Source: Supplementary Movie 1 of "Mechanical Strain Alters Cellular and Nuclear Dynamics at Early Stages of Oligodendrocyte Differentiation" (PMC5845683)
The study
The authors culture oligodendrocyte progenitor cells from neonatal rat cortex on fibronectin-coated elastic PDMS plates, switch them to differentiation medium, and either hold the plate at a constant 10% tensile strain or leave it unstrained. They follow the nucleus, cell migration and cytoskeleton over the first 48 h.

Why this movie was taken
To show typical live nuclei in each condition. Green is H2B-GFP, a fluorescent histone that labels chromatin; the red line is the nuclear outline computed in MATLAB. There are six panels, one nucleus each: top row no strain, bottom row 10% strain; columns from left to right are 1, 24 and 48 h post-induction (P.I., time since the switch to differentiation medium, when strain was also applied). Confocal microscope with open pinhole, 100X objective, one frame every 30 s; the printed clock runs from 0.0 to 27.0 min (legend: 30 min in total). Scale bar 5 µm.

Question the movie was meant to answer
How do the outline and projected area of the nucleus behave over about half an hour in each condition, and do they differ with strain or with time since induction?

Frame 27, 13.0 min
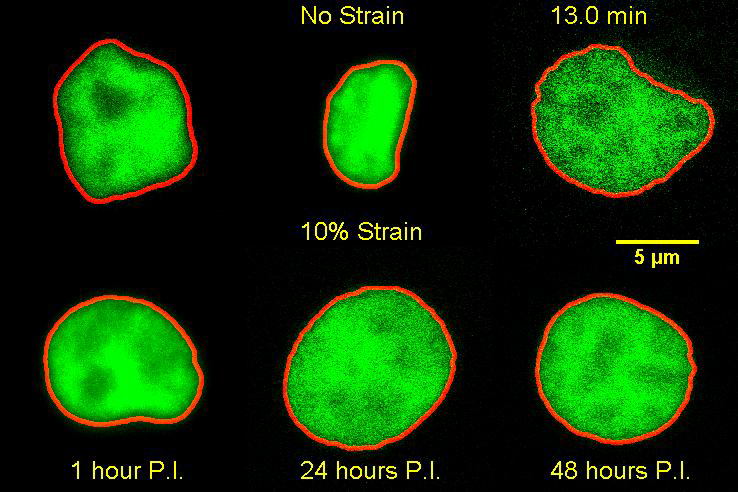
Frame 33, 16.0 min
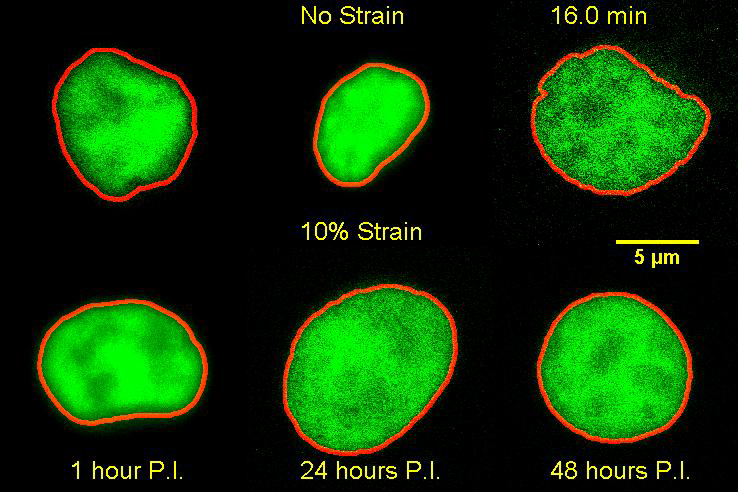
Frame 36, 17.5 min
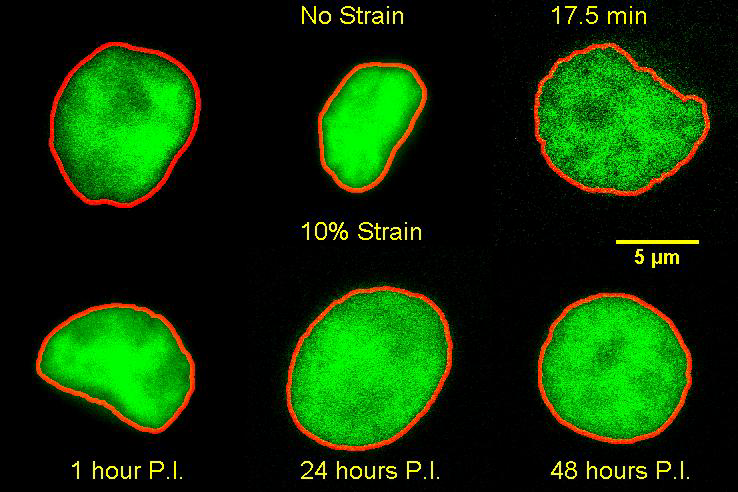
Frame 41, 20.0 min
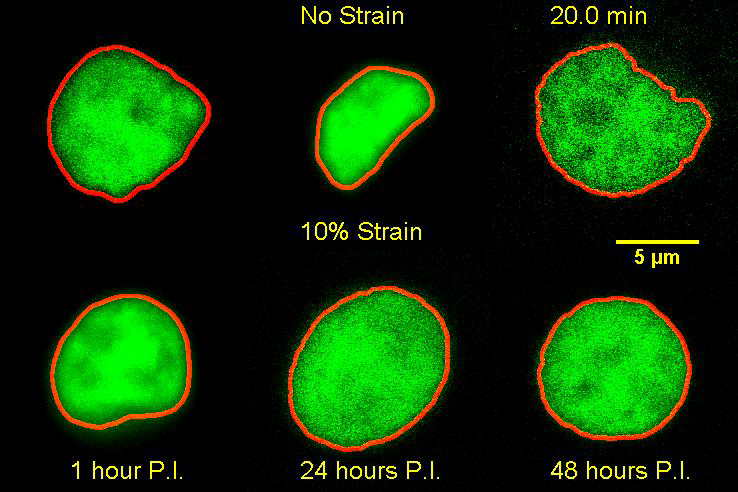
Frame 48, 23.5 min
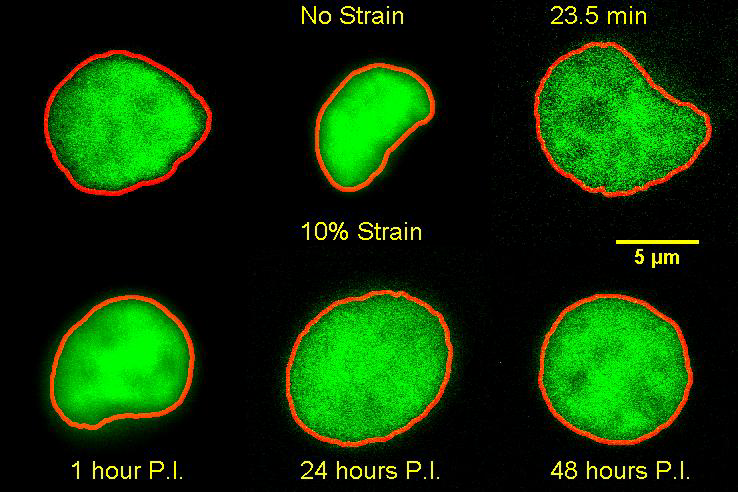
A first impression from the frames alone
The nucleus jumps to a comma shape within 30 s, holds it for two minutes and jumps back. Seen: the nucleus turns from an oval into a comma between 17.0 and 17.5 min and loses about a sixth of its projected area. It holds the comma to 19.5 min and becomes a dome by 20.0. The vacated area is nearly dark, and the histone-poor pockets are rearranged at both jumps. Known: soft nuclei dent under local load and recoil. Inference: a held state with fast entry and exit looks more like switching between two resting orientations or two mechanical states (snap-through, or a load that latches and releases) than like continuous flicker. The wholesale pattern change favours rolling of a non-spherical nucleus. Fluctuation measures that assume small random motion would miss or misread such events.

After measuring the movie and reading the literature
Sudden comma-shaped nucleus coincides with a grainier image
One stretched cell's nucleus seems to snap into a comma shape for about two minutes, but its picture turns several-fold grainier in exactly those five frames, so a change in how it was imaged is a likelier main cause than a switch between two nuclear shapes.

This is one event in one of six nuclei, and the tests that would settle it (focus log, z-stack, raw counts, bright field) cannot be run on this file.

In the strained nucleus filmed one hour after induction, an oval becomes a comma between frames 35 and 36 and a dome between 40 and 41. The outline change is not noise. Area falls 15.6% and later rises 17.4%, against a usual one-frame step of 1.5%, and the chromatin pattern loses its correlation at both jumps (0.37 and 0.29, median 0.97). The comma is not a fixed state: it shrinks a further 9.7% in two minutes. Nor does the nucleus return: the dome is 11% smaller than the oval and patterned differently.

The deciding measurement is grain. In all five comma frames, and none of the other 50, variance relative to mean is raised: 0.20 before, 0.54 rising to 0.86, then 0.157, while displayed brightness and saturation stay level. Two other noise estimates agree. I infer that fewer photons were collected and each frame was stretched to full contrast; a gain or averaging change could do the same. A nucleus that only dented, rolled or snapped under an open pinhole should not lose most of its light. Haze and sharpness also step and drift through the recording as defocus and refocus would, so a depth shift is my leading cause.

Several measurements go against this. The comma is crisp and nearly halo-free, unlike plain defocus. The focus-like step at frame 26 changed area by only 0.5%. The unstrained 24 h nucleus jumps 25% at frame 53 without a grain rise, and its grain is erratic. Real rolling or denting therefore remains possible, alone or combined.

In-plane rotation is not supported: matches across the jumps are no better than with unrelated nuclei. Out-of-plane rolling is untested. A cut common to all panels is not supported. The other three movies offer no usable test.

The passages read in the paper do not discuss such jumps. Fig. 2C contains a two-minute off-scale drop at about 20-22 min that resembles this one, though its identity is not shown. These five frames lift this nucleus's area variation from 1.79% to 4.69%, where the study compares group means of roughly 3% and 2%. One nucleus cannot show that those means are affected, but traces could be screened for simultaneous jumps in raw intensity. I found no report of nuclear snap-through, and the viscous-shaping view argues against it.

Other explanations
1. Real out-of-plane rolling or tilting of a non-spherical nucleus, possibly with soma lift (about 0.2). For: pattern and outline both change; nuclear rotation is known in migrating neurons (PMC11310688). Against: grain. In-plane rotation is not supported: best rotated match 0.61 and 0.65 across the jumps, no better than unrelated nuclei (0.46-0.74), ordinary adjacent frames 0.86. That test does not address out-of-plane rolling.
2. Real local denting with recoil (about 0.12). For: one-sided flattening is seen at frames 26-34 here and in the unstrained 24 h nucleus. Against: pattern change across the whole nucleus plus grain.
3. Detector, laser or averaging change together with a real deformation (about 0.06). Needs coincident events at both jumps.
4. Snap-through between two mechanical states (about 0.02). Against: not a stable state, return is to a third shape, grain changes only then. Not tested mechanically.
5. Cut or dropped frames. In all panels: not supported, since at 41 the other panels' IoU ranks are 9-52 of 54. At 36 the unstrained 1 h nucleus also has its lowest IoU, and at 26 the unstrained 24 h one does; I treat these as coincidence, untested. A gap in this panel alone cannot be excluded: the movie has 55 frames, the Methods say 60.

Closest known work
Nearest: PMC5845683 (source; opened): same cells and readout; large brief area excursions are plotted in Fig. 2C but not discussed in what I read. What is left beyond it is only the coincidence of one excursion with a grain change. PMC11310688 (passages opened): nuclear rotation in migrating cerebellar granule neurons, reduced in Nesprin-2 mutants; different cells, no area jump in the passages read. PMC8730821 (passages opened): nuclei soft at constant volume and surface, shaped by moving cell boundaries without elastic recoil; allows dents, argues against stored-energy snapping. PMC5397481 and PMC4490570: abstract openings only, strain-promoted OPC differentiation and deformable nuclei with untethered chromatin. The snap-through search returned man-made shells and actuators plus PMC8730821; the focus-artefact search returned nothing relevant.

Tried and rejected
First segmentation had clipped boxes and was discarded; redone in a check. In-plane rotation and mirror search: scores at chance level. Repeated frames: none in this panel (minimum mean difference 5.9). A cut common to all panels: not supported. Saturation: level across the jumps. Movie 3 area series: unreliable. Grain-to-photon conversion is approximate because the movie is contrast-stretched, resampled and compressed (residual autocorrelation 0.3-0.6 at 1 px).

